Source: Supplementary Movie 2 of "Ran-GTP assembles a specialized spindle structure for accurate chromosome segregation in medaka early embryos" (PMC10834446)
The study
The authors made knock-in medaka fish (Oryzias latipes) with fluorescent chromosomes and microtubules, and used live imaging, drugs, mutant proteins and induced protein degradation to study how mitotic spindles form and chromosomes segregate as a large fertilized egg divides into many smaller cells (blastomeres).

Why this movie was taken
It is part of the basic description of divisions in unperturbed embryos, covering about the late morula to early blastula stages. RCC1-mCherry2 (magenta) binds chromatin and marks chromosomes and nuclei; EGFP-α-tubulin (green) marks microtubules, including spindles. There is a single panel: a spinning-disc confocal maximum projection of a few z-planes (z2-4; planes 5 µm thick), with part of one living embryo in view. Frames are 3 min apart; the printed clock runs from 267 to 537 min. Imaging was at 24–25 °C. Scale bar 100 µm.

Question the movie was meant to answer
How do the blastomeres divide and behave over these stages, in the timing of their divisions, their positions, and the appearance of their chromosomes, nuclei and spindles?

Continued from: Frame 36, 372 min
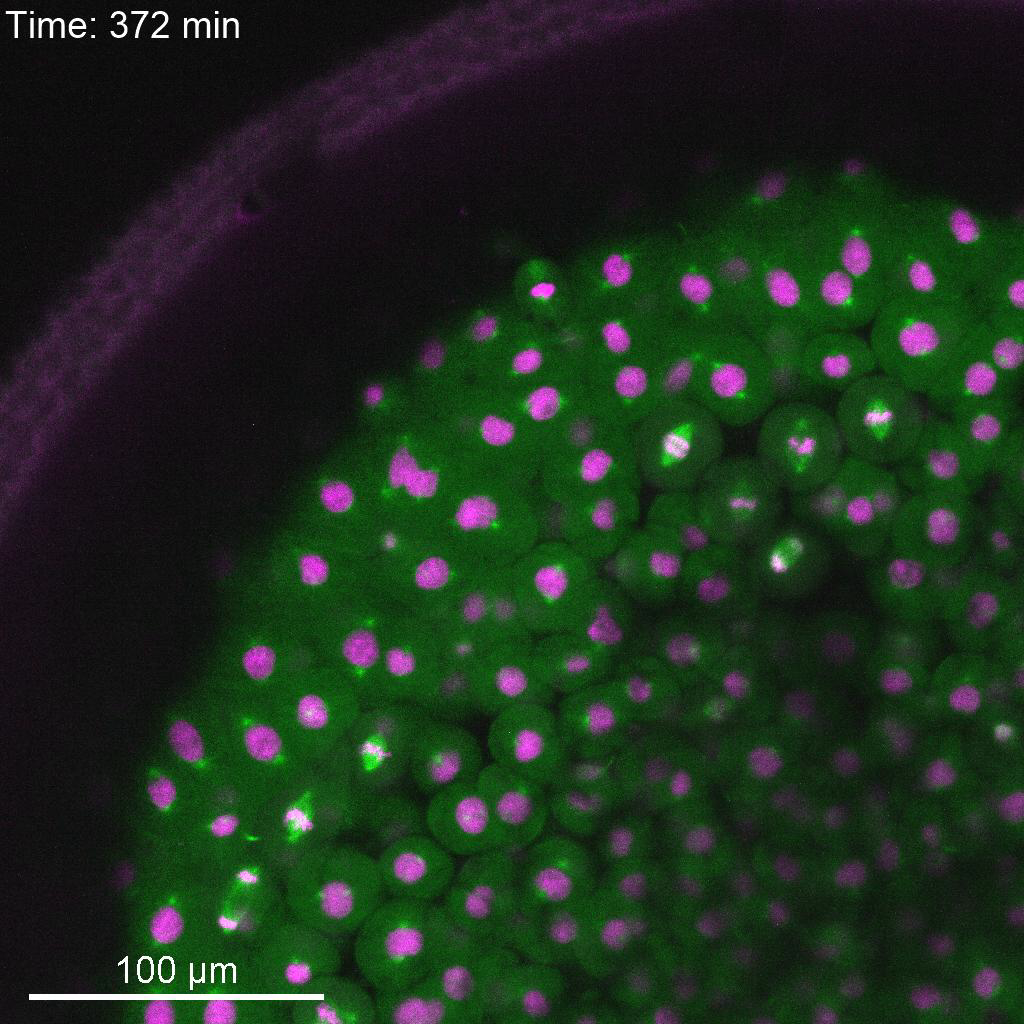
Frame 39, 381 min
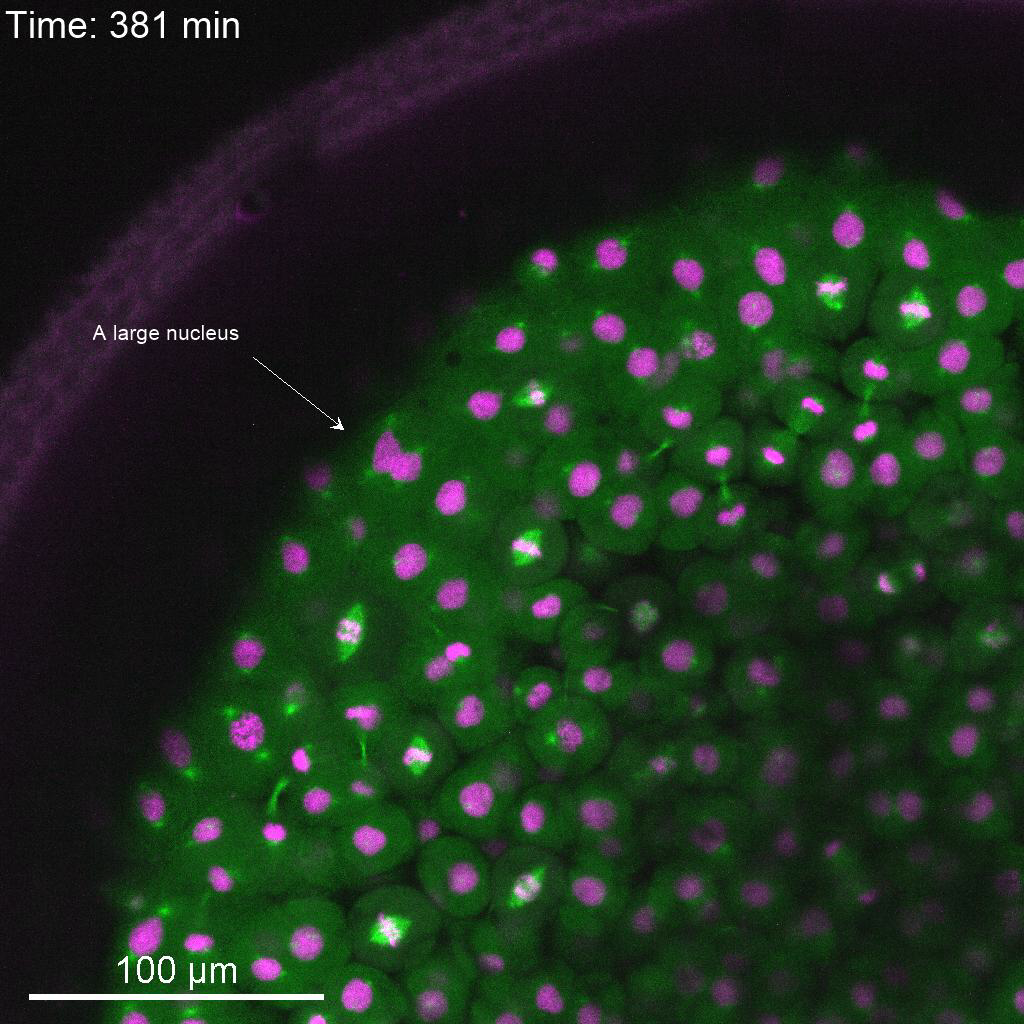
The first left edge blastomeres are now ending their long interphase, so their cycle is extended rather than arrested. One cell inside that edge, its centrosomes already separated, had granular, condensing chromatin by 375 min and a bipolar spindle by 378 min. Followed back, it divided with the group at 315 min, so its cycle has lengthened to well over 60 min from about 36. Another nearby is now in prophase. Many edge neighbours still wait. At the upper edge, two large cells have built spindles, so entry there is spreading outward as the inner group around the gap finishes: its sisters have compact chromatin, some joined by midbody-like bridges.

The nuclei in the binucleate cell still form one continuous, notched mass, which the authors now label a large nucleus. This raises the possibility of nuclear fusion, although the earlier contact was reversible. Two lobes remain, and without an envelope marker, tight apposition or overlap could look the same. Tubulin foci still flank the mass, but no spindle has formed.

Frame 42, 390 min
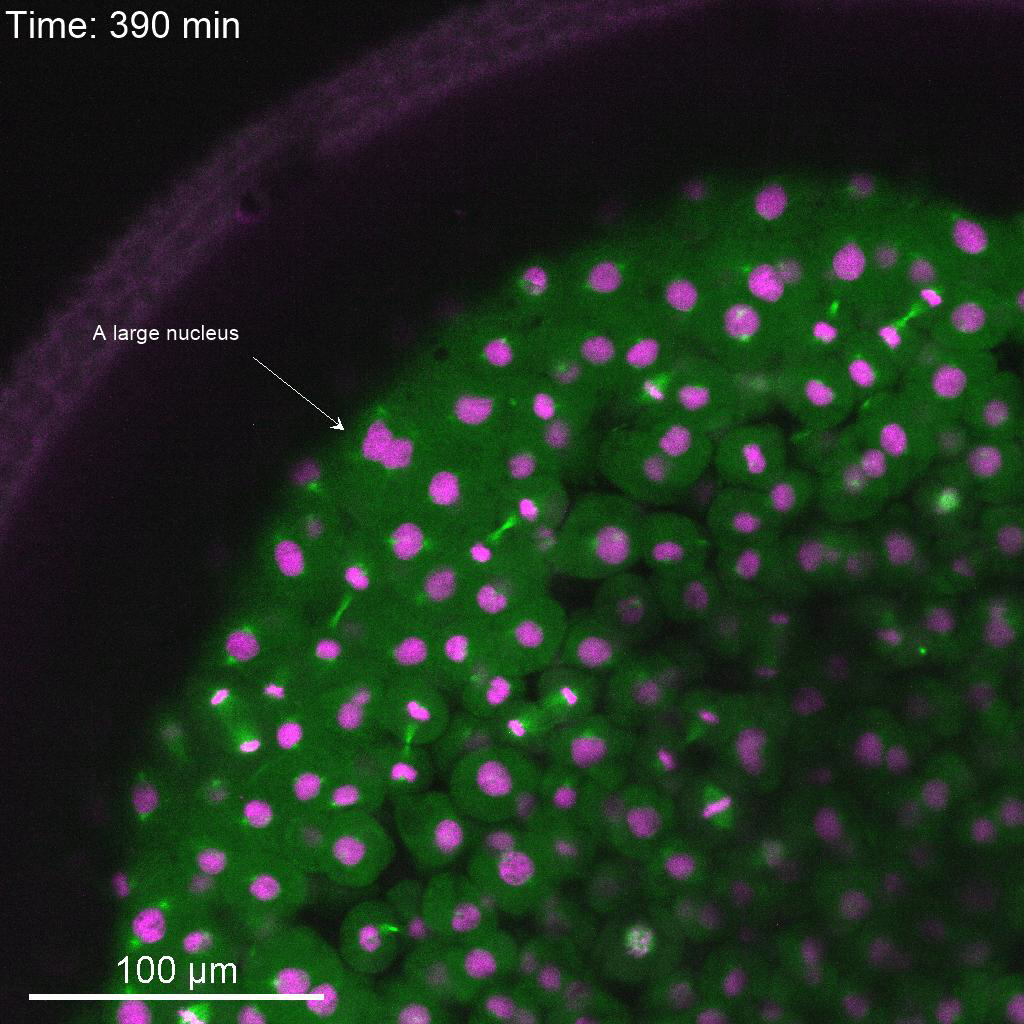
The blastomeres already in mitosis now complete it, while few edge neighbours follow, so the left edge round is drawn out cell by cell. The edge cell in prophase at 381 min had a bipolar spindle by 384 min and now has widely separated chromatids. An inner cell took the same path in step with it, again about 9 min, although the edge cell's preceding interphase was probably much longer.

The earlier edge cell, which had a spindle at 381 min, separated its chromatin by 384 min. The broad tubulin array between its sisters narrowed by 387 min and is now a thin rod. Central-spindle microtubules are probably being bundled and then squeezed by the cleavage furrow into a midbody bridge. This supports my midbody reading, and several other cells show the same.

Most left edge cells still wait, now about 75 min after the group's last anaphase. The large nucleus remains two-lobed without a spindle, so fusion is still unproven and its mitosis remains the test.

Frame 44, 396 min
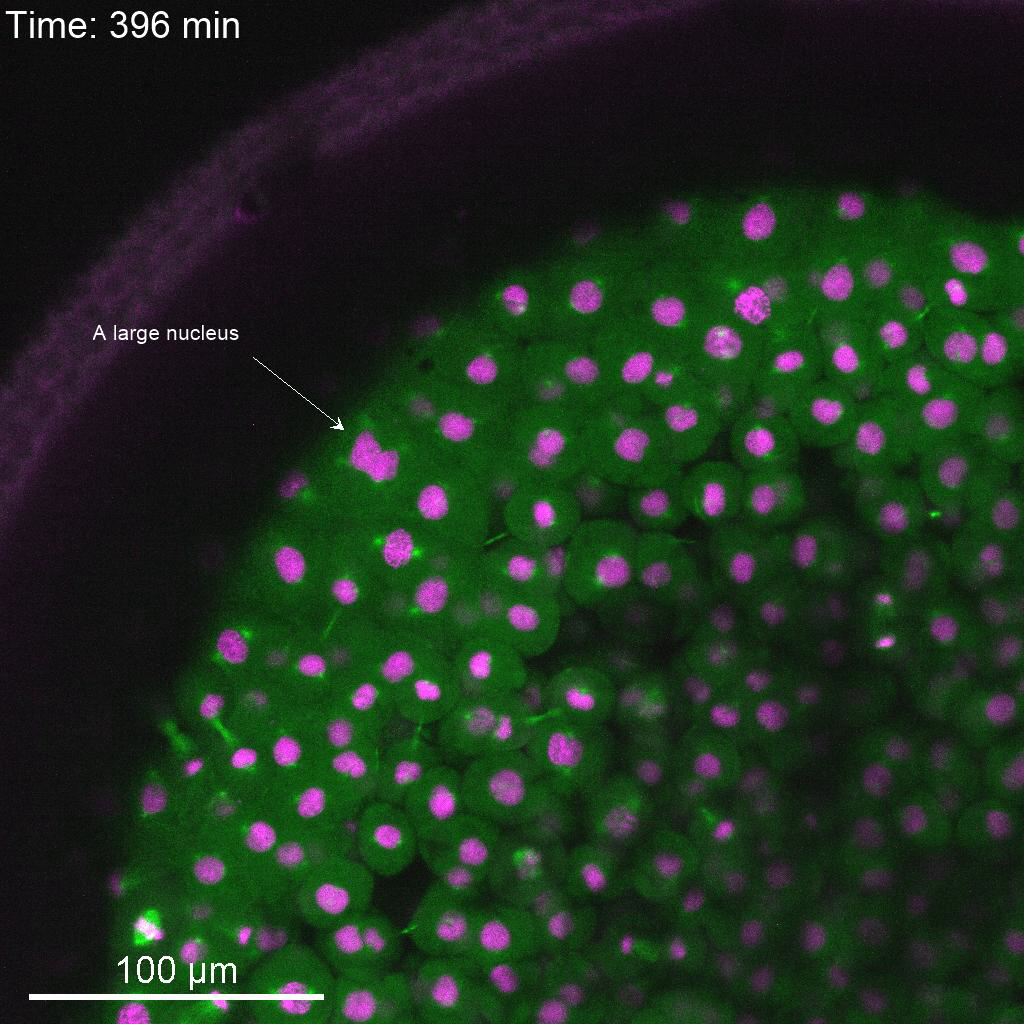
Several long-waiting edge blastomeres are now committing to mitosis, so the drawn-out round is gaining recruits at separated sites rather than spreading cell to cell. One cell at the upper edge and two inside the left edge had smooth nuclei with separated centrosomes at 390 min. Their chromatin is now granular and, in at least one, the centrosomes are distinctly brighter in tubulin: prophase condensation with growing asters, probably driven by rising CDK1. A lower left edge cell had gathered microtubules around its chromosomes by 393 min and now has a compact spindle. If these belong to the group that last divided near 312-315 min, their cycle exceeds 80 min.

Deeper cells still divide quickly once committed: one held an aligned plate on a bipolar spindle at 393 min and now has well-separated sisters. The inner and edge anaphase pairs of 390 min are rebuilding nuclei across narrowed midbody bridges.

The large nucleus stays two-lobed, with tubulin foci beside it but no spindle, so whether its nuclei fused remains open.

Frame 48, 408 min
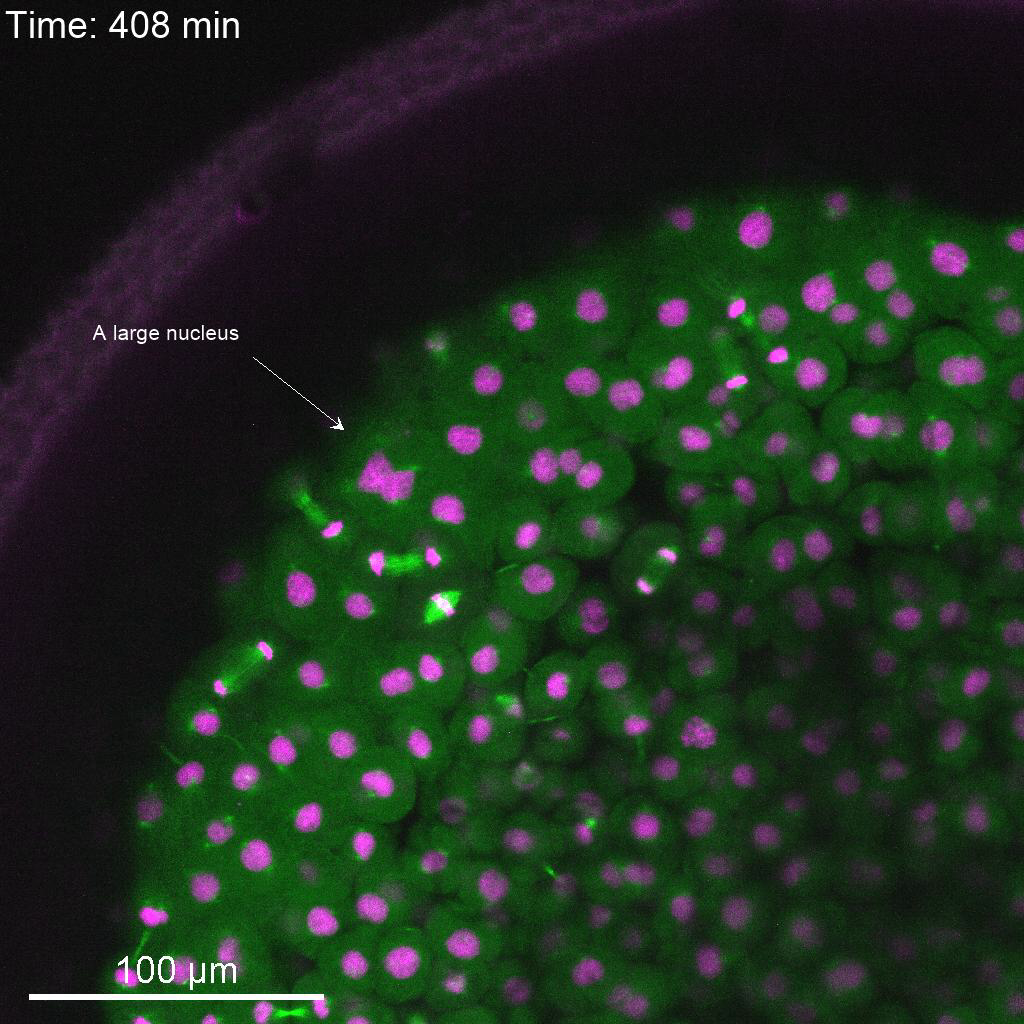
The edge blastomeres that committed at 396 min have now run through mitosis nearly together, so this part of the rim keeps a loose local synchrony despite its long wait. The left edge cell with the bright centrosomes had a spindle by 399 min, a tight plate by 402 min and separating sisters by 405 min, 90 min after its previous anaphase; dense central-spindle microtubules now lie between them. Its own sister from 315 min is still in interphase, so synchrony does not simply follow lineage. Other edge cells, including two at the upper edge, took similar courses within a few minutes. An inner neighbour condensed later and has only now aligned its plate. Prophase to anaphase still takes about 9-12 min, even after an interphase more than twice as long as before.

These metaphase spindles measure roughly 15-17 µm, about half the early ones, so spindle size has probably scaled down with the shrinking cells, though tilt affects such estimates.

Deep cells are also changing places more than rim cells: since about 357 min their nuclei have moved roughly 8 µm relative to neighbours in 15 min, against 2-3 µm at the edge, although some tracks in the crowded depth are uncertain. The large nucleus remains lobed, with no spindle, while cells right beside it divide.

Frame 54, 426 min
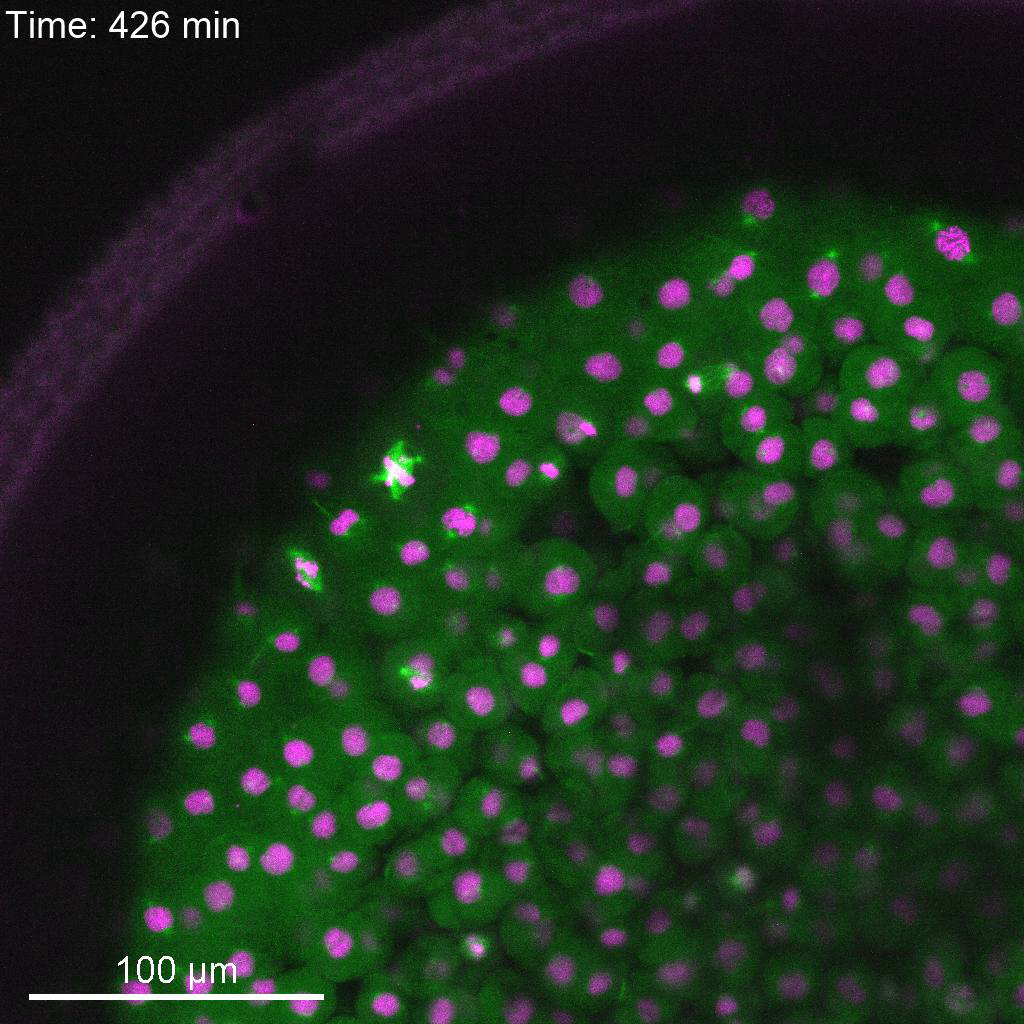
The cell with the large nucleus has finally entered mitosis, and all its chromosomes now sit in one multipolar spindle. Its two lobes had granular, condensing chromatin by 417-420 min, ringed by several bright tubulin foci. By 423 min microtubules had invaded the chromatin, and a star with about four or more arms now surrounds unaligned chromosomes. The cell probably inherited two centrosomes and duplicated both. At 312 min its two chromosome sets lay apart and built separate spindles; now they lie together, so the poles compete for them. This supports a shared cytoplasm, but not nuclear fusion: the lobes stayed distinguishable through prophase, and apposed nuclei could merge their chromosomes at envelope breakdown.

This mitosis comes over 100 min after its last anaphase, but the delay is not unique: a rim neighbour that divided at 315 min is only now in prometaphase, although its sister reached anaphase at 405 min. Two sisters can therefore drift more than 20 min apart within one cycle. Elsewhere, an upper edge cell is in prophase, edge sisters rebuilt nuclei and an inner cell went from condensation at 408 min to anaphase at 417 min.

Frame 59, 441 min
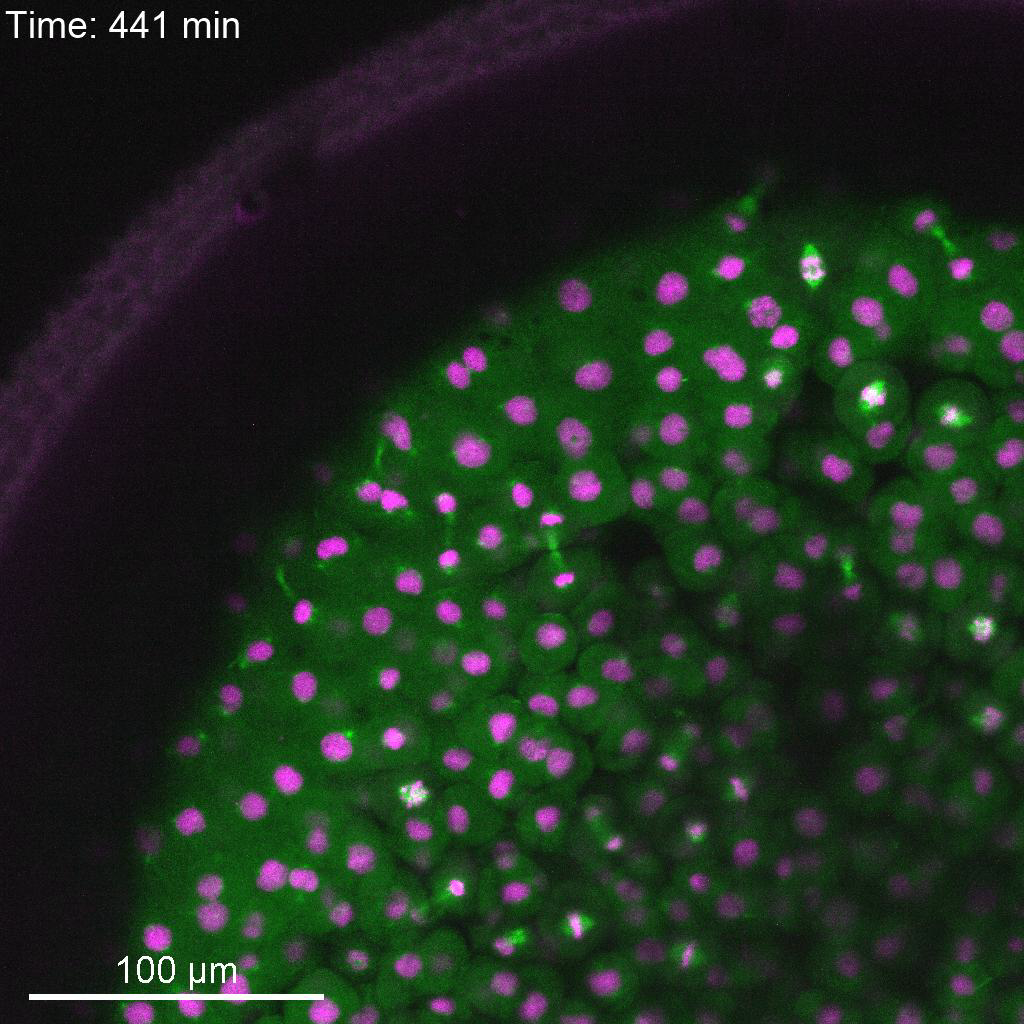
The cell with the multipolar spindle has gone through anaphase without visible delay and split its chromosomes into three masses. By 429 min one long chromatin plate had moved to one side and a two-part set to the other, so some poles had probably clustered into a roughly bipolar arrangement. The two-part set then separated into two small nuclei lying side by side, joined to the larger opposite nucleus by one narrowing bridge. One main cleavage is likely, possibly leaving another binucleate daughter, and the sets are probably unequal, though projected size does not measure chromosome number. Condensation to anaphase took about 9-12 min, like ordinary neighbours, so multipolarity triggered no obvious arrest. A weak spindle checkpoint, as described in other early fish embryos, or attachments that satisfied it could explain this.

Normal bipolar neighbours kept the same pace: a rounded inner cell condensed chromatin at 429 min and separated its sisters by 438 min. Meanwhile scattered deeper cells and an upper edge cell have newly built spindles, so divisions remain unsynchronised.

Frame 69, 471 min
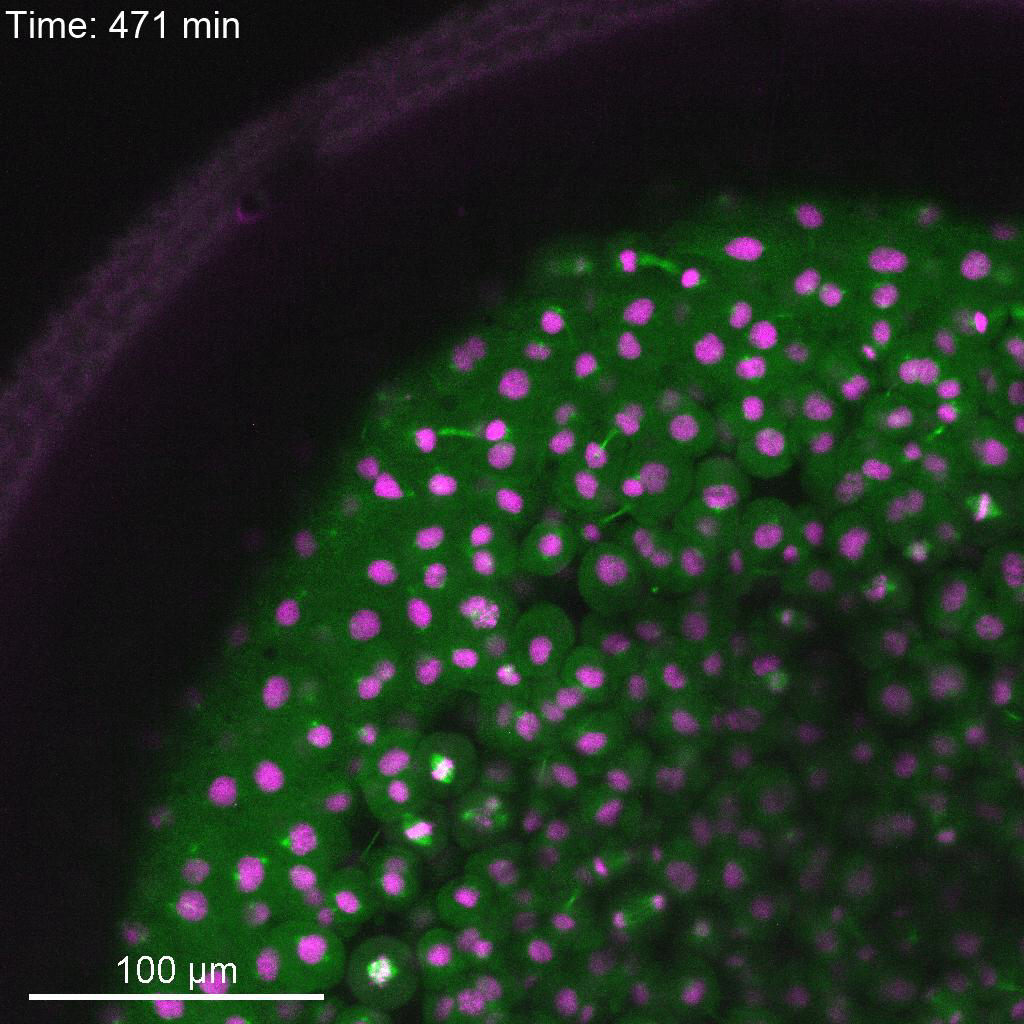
The blastomeres keep dividing in small, offset groups, and several long-waiting edge cells have now taken their turn. One left edge cell went from an interphase nucleus at 450 min to a spindle by 456 and widely separated sisters by 462. Its broad midzone microtubules had narrowed to a thin bridge by 471 min, and an upper edge cell followed about 3 min behind. A cell farther down, inside the left edge, condensed chromatin at 447 min and was in anaphase by 456. The roughly 9-12 min mitosis therefore persists, and the added cycle time still lies in interphase.

A new group is now starting beside a gap that opened at the lower left by about 465 min: three rounded cells hold spindles and a fourth has scattered chromosomes. The sister nuclei left by these rounds are more numerous and generally smaller, as expected when cleavage partitions cytoplasm without growth.

The two small nuclei from the multipolar division remain side by side near the edge, in interphase. The bridge toward their larger opposite nucleus lasted until about 465 min, over half an hour after anaphase; that nucleus then faded, probably out of the imaged planes. The pair has survived the missegregation so far, but its chromosome content is unknown.

